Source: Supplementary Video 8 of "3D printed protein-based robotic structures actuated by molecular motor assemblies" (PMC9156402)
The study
The authors 3D print microscopic structures from a protein hydrogel (bovine serum albumin with biotin), coat them with a layer of biotinylated rabbit muscle actin filaments held by neutravidin, and add filaments of rabbit skeletal muscle myosin II. No living cells are present.

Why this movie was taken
It tests remote control of a printed miniature arm, made of a microhand (a palm panel with five fingers on soft joints) joined to a chain of V-shaped hinge units. The coated arm was incubated in the dark with myosin filaments and 1 mM NPE-caged ATP, which releases ATP when illuminated at 405 nm; the laser can be aimed at chosen regions. Blue is actin labelled with Alexa Fluor 647 phalloidin; myosin is not shown. Frames are 3D confocal views in a single panel, with a printed clock (0 min in the first frame, 3 min in the last) and printed labels "Step1" and "Step2". Scale bar 10 µm.

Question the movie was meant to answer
Does the shape or position of any part of the arm change with targeted light, and if so where and when?

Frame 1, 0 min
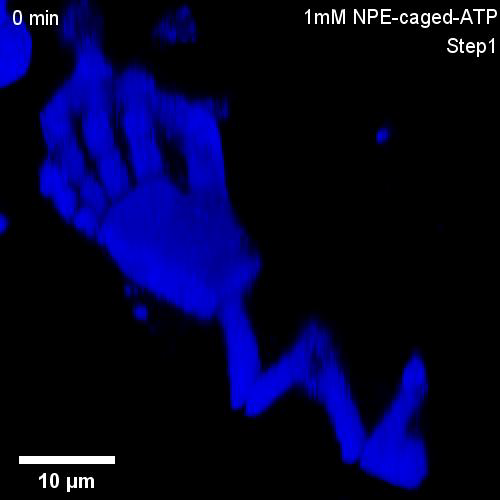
This arm is a cell-free muscle analogue: a printed albumin gel is the skeleton, and actin anchored to it by biotin and neutravidin is the skin on which myosin II filaments can pull. In muscle, bipolar myosin filaments draw oppositely oriented actin filaments together, spending one ATP per head per cycle. The actin here probably has no sarcomere-like order, so myosin should shrink the coat as a network, with bending concentrated where the gel is thin and soft, at the finger joints and V-hinges.

Caged ATP cannot fuel the heads until 405 nm light frees it. Without usable ATP, myosin should hold actin in rigor, as tight crosslinks that do not cycle, though myosin is unlabelled and this state is inferred. Targeted light tests whether force can be confined to one part, even though freed ATP can diffuse across 10 µm in well under a second.

At 0 min, under Step1, the arm looks relaxed: phalloidin-labelled actin covers the palm, fingers and hinge chain, the fingers stand apart with clear gaps between most of them, and the chain keeps its open zigzag. Nothing yet shows contraction; this is the reference shape.

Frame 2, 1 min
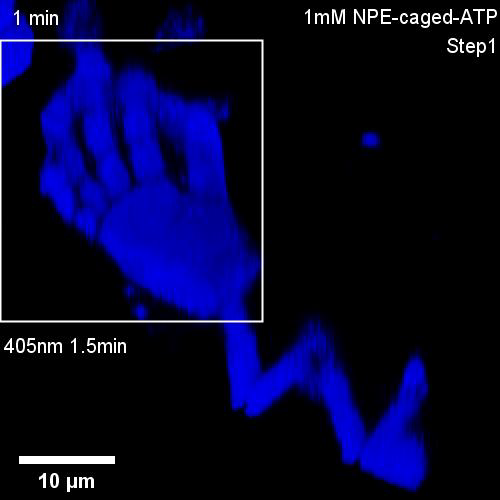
The arm is still holding its resting shape as the first light dose is assigned to the hand. The box marked "405nm 1.5min" encloses the palm, fingers and wrist and leaves nearly all of the hinge chain outside. Finger gaps, palm outline and chain zigzag all match 0 min, so the actin coat has not visibly contracted.

The frame does not show whether the light is already on. If it is not, this minute is a dark baseline, suggesting that any ATP leaking from the cage is too little to drive visible shortening. If it is on, too little ATP has probably been freed yet: NPE cages absorb 405 nm light only weakly, which would explain a dose lasting minutes, and myosin must also build enough tension to bend the gel.

The unlit chain now serves as an internal control for whether force stays in the lit hand or spreads with diffusing ATP.

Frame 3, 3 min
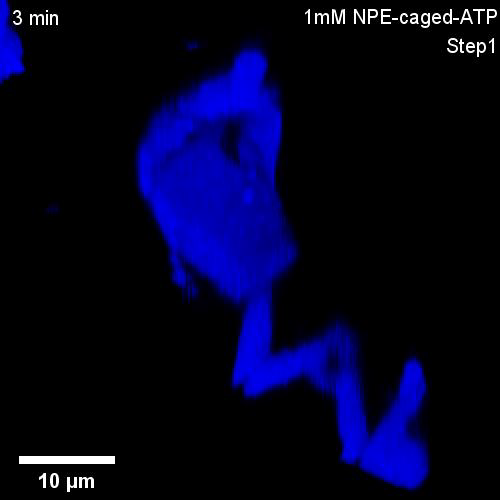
The hand has contracted into a loose fist, presumably because light-freed ATP set the myosin heads cycling so that they drew the actin coat together. The fingers, spread at 1 min, now gather and fold at the palm's far edge as a bright phalloidin band, with one dark gap left and one tip still projecting. The palm keeps roughly its size, supporting the idea that the coat bends soft joints more readily than it compresses a thick panel.

The end hinge has also closed, although it lay outside the light box: its V narrowed from about 40° to 25°, while its end block stayed put. This helped swing the whole hand, carrying the wrist about 3 µm. The middle bend opened by roughly 11°, and the hinge nearest the hand widened slightly, so the chain did not contract uniformly.

Bending was therefore not confined to the lit hand. ATP diffusing down the chain is a likely cause, with the end hinge perhaps the softest joint; stray light or bending in depth could contribute. Both changes occurred somewhere within these 2 minutes, and this movie alone cannot exclude a direct effect of light on the gel.

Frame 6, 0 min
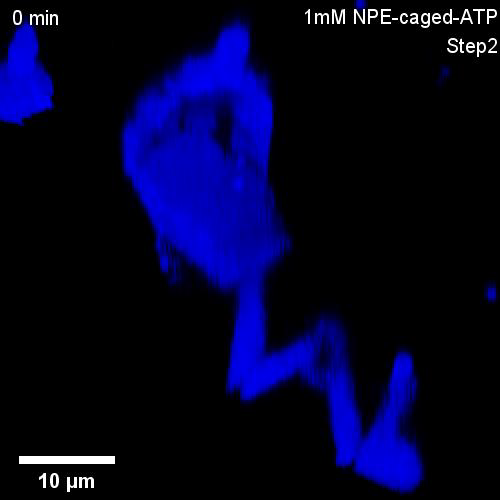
The hand stays clenched as the clock restarts for Step2, so the first contraction outlasted its light dose. The fist and chain already held almost still from 3 to 5 min of Step1, with neither further closure nor reopening; the pause before this restart is not shown. The folded fingers still form a phalloidin-bright band along the palm's far edge, with the same tip projecting. A purely elastic gel should reopen once tension fell, so something holds the actin coat shortened. Probably the freed ATP was hydrolysed or diluted and the myosin heads returned to rigor, locking the rearranged network. Residual ATP keeping tension up is also possible.

The end hinge likewise keeps its narrowed V, at about 23° against about 26° at 5 min of Step1. The second dose will therefore act on a joint that has already partly closed, not on one at rest.

The hand sits higher and the first link looks longer, but all the chain segments turned together by about 3-6°, and a neighbouring printed structure shifted the opposite way, toward the arm. That pattern suits a changed 3D viewing angle better than movement, so neither this stretch nor the slightly wider gap beneath the fingers is good evidence of relaxation.

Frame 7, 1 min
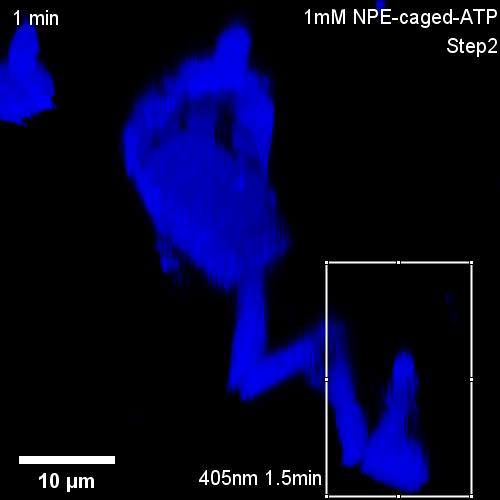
The arm is essentially holding its shape while the second dose is assigned to the far end of the chain. The new "405nm 1.5min" box covers the last hinge and its two arms, cuts through the hinge before it, and leaves the hand and first hinge outside. The actin coat at the targeted hinge has not visibly drawn its arms together. The hinge base sits about 0.5 µm farther from the hand while the end arm's tip stays put, a shift too small and blurred to count as contraction.

As in Step1, the frame does not show whether the light is on, so this is either a dark baseline or too early for enough ATP to be released.

The fist has stayed closed for another minute with no visible reopening, consistent with actin crosslinked by rigor myosin, though it does not exclude residual tension. The controls have now swapped: the already contracted hand is the unlit part, but being closed, it is a poor sensor of ATP diffusing from the chain. The unlit first hinge is the better one.

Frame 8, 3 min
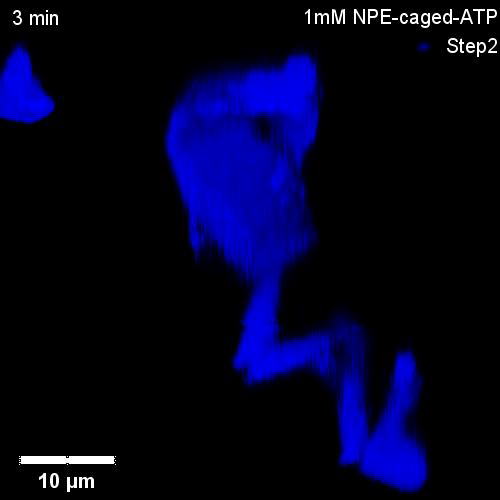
The light-targeted end hinge has now closed further, swinging the rest of the arm sideways like a forearm on an elbow. Photoreleased ATP probably set myosin cycling again in the actin coat around this soft joint. Its V narrowed from about 23° to 12°, as the hand-side arm turned toward the end arm, whose base and tip stayed in place, perhaps because it is anchored. This small bend is amplified along the chain: the palm moved about 4 µm and the projecting fingertip about 7 µm sideways.

The two hinges nearer the hand changed their V angles by only a few degrees and turned together, so they were mostly carried passively. That is consistent with local myosin action, but does not prove it: the same end hinge closed by about 15° in Step1 when it was not targeted, so it may simply be the joint that responds most readily to any freed ATP.

The fist remains closed. Its finger gap looks smaller than at 1 min, but about as large as when the fist first formed. The neighbouring structure also appears shorter, so tilt in depth could explain the change, although ATP reaching the unlit hand is possible too. The end hinge closed at some point within these 2 minutes; direct light effects on the gel remain unexcluded here.

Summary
This arm is a cell-free muscle analogue: myosin II filaments pull on actin anchored to a printed albumin gel, and the gel converts that pull into bending at its thin joints. In the dark, without usable ATP, myosin is probably locked onto actin in rigor. At Step1 0 and 1 min the fingers stayed spread. By 3 min, after 405 nm light was assigned to the hand, they had folded into a loose fist. The end hinge, outside the light box, had also narrowed from about 40° to 25°, helping swing the hand. This posture then held through 5 min.

At Step2 0 min the fist was still closed and the end hinge still narrow. The second dose was assigned to the end of the chain; nothing clear had moved at 1 min. By 3 min the end hinge had narrowed further, from about 23° to 12°, carrying the palm about 4 µm and the projecting fingertip about 7 µm sideways, and it stayed bent through 5 min. The simplest reading is that photoreleased ATP set myosin cycling, with some ATP acting beyond the lit region. ATP, myosin and tension were not imaged.

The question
Yes, shape and position changed after targeted light. In Step1 the fingers closed and the untargeted end hinge bent between 1 and 3 min; in Step2 the targeted end hinge bent again between 1 and 3 min, swinging the rest of the arm. The 0 and 1 min frames show each step's starting shape, the 3 min frames the result, and the 4 and 5 min frames its persistence.

The movie answers where and when a visible change occurred, but strict confinement is not supported, because the end hinge moved at least as much when untargeted as when targeted. Finger folding did require the first dose or its timing. Onset and speed are hidden in the two-minute gaps. Another movie from this paper shows a similar arm closing its fingers and hinges over about 12-15 min in 0.5 mM bath ATP, which favours an ATP-driven cause. It does not exclude a direct light effect: controls lacking myosin or caged ATP are not shown here, and this is one arm.

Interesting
1. The fist outlasted its light dose. Rigor crosslinks may lock the shortened actin coat, like a catch, though residual ATP or permanent gel deformation could also do so. In the paper's V-unit movie, raising ATP from 0.5 to 4 mM partly reopened the units, so at least some closure there is reversible. Persistence is clear, its cause uncertain. Washing in ATP with a myosin inhibitor such as blebbistatin, or severing actin with gelsolin, should reopen an elastic fist.

2. The end hinge closed by about 15° in Step1 while outside the light box, whereas the hinge next to the lit hand did not close. Diffusing ATP should reach the nearer hinge first, so the end hinge may be softer or better loaded with myosin; bending in depth could also distort these projected angles. The narrowing is clear, its cause a guess. Fixed-view 3D angle measurements, with an ATP-scavenging enzyme such as apyrase in solution, would test this.

3. The fingers folded far more than the end hinge for the same stated exposure time. Joint stiffness, actin or myosin loading, or the hinge's earlier partial closure could limit its bending. The difference is clear, the cause a guess. Labelling myosin, measuring joint stiffness and varying dose would separate these.

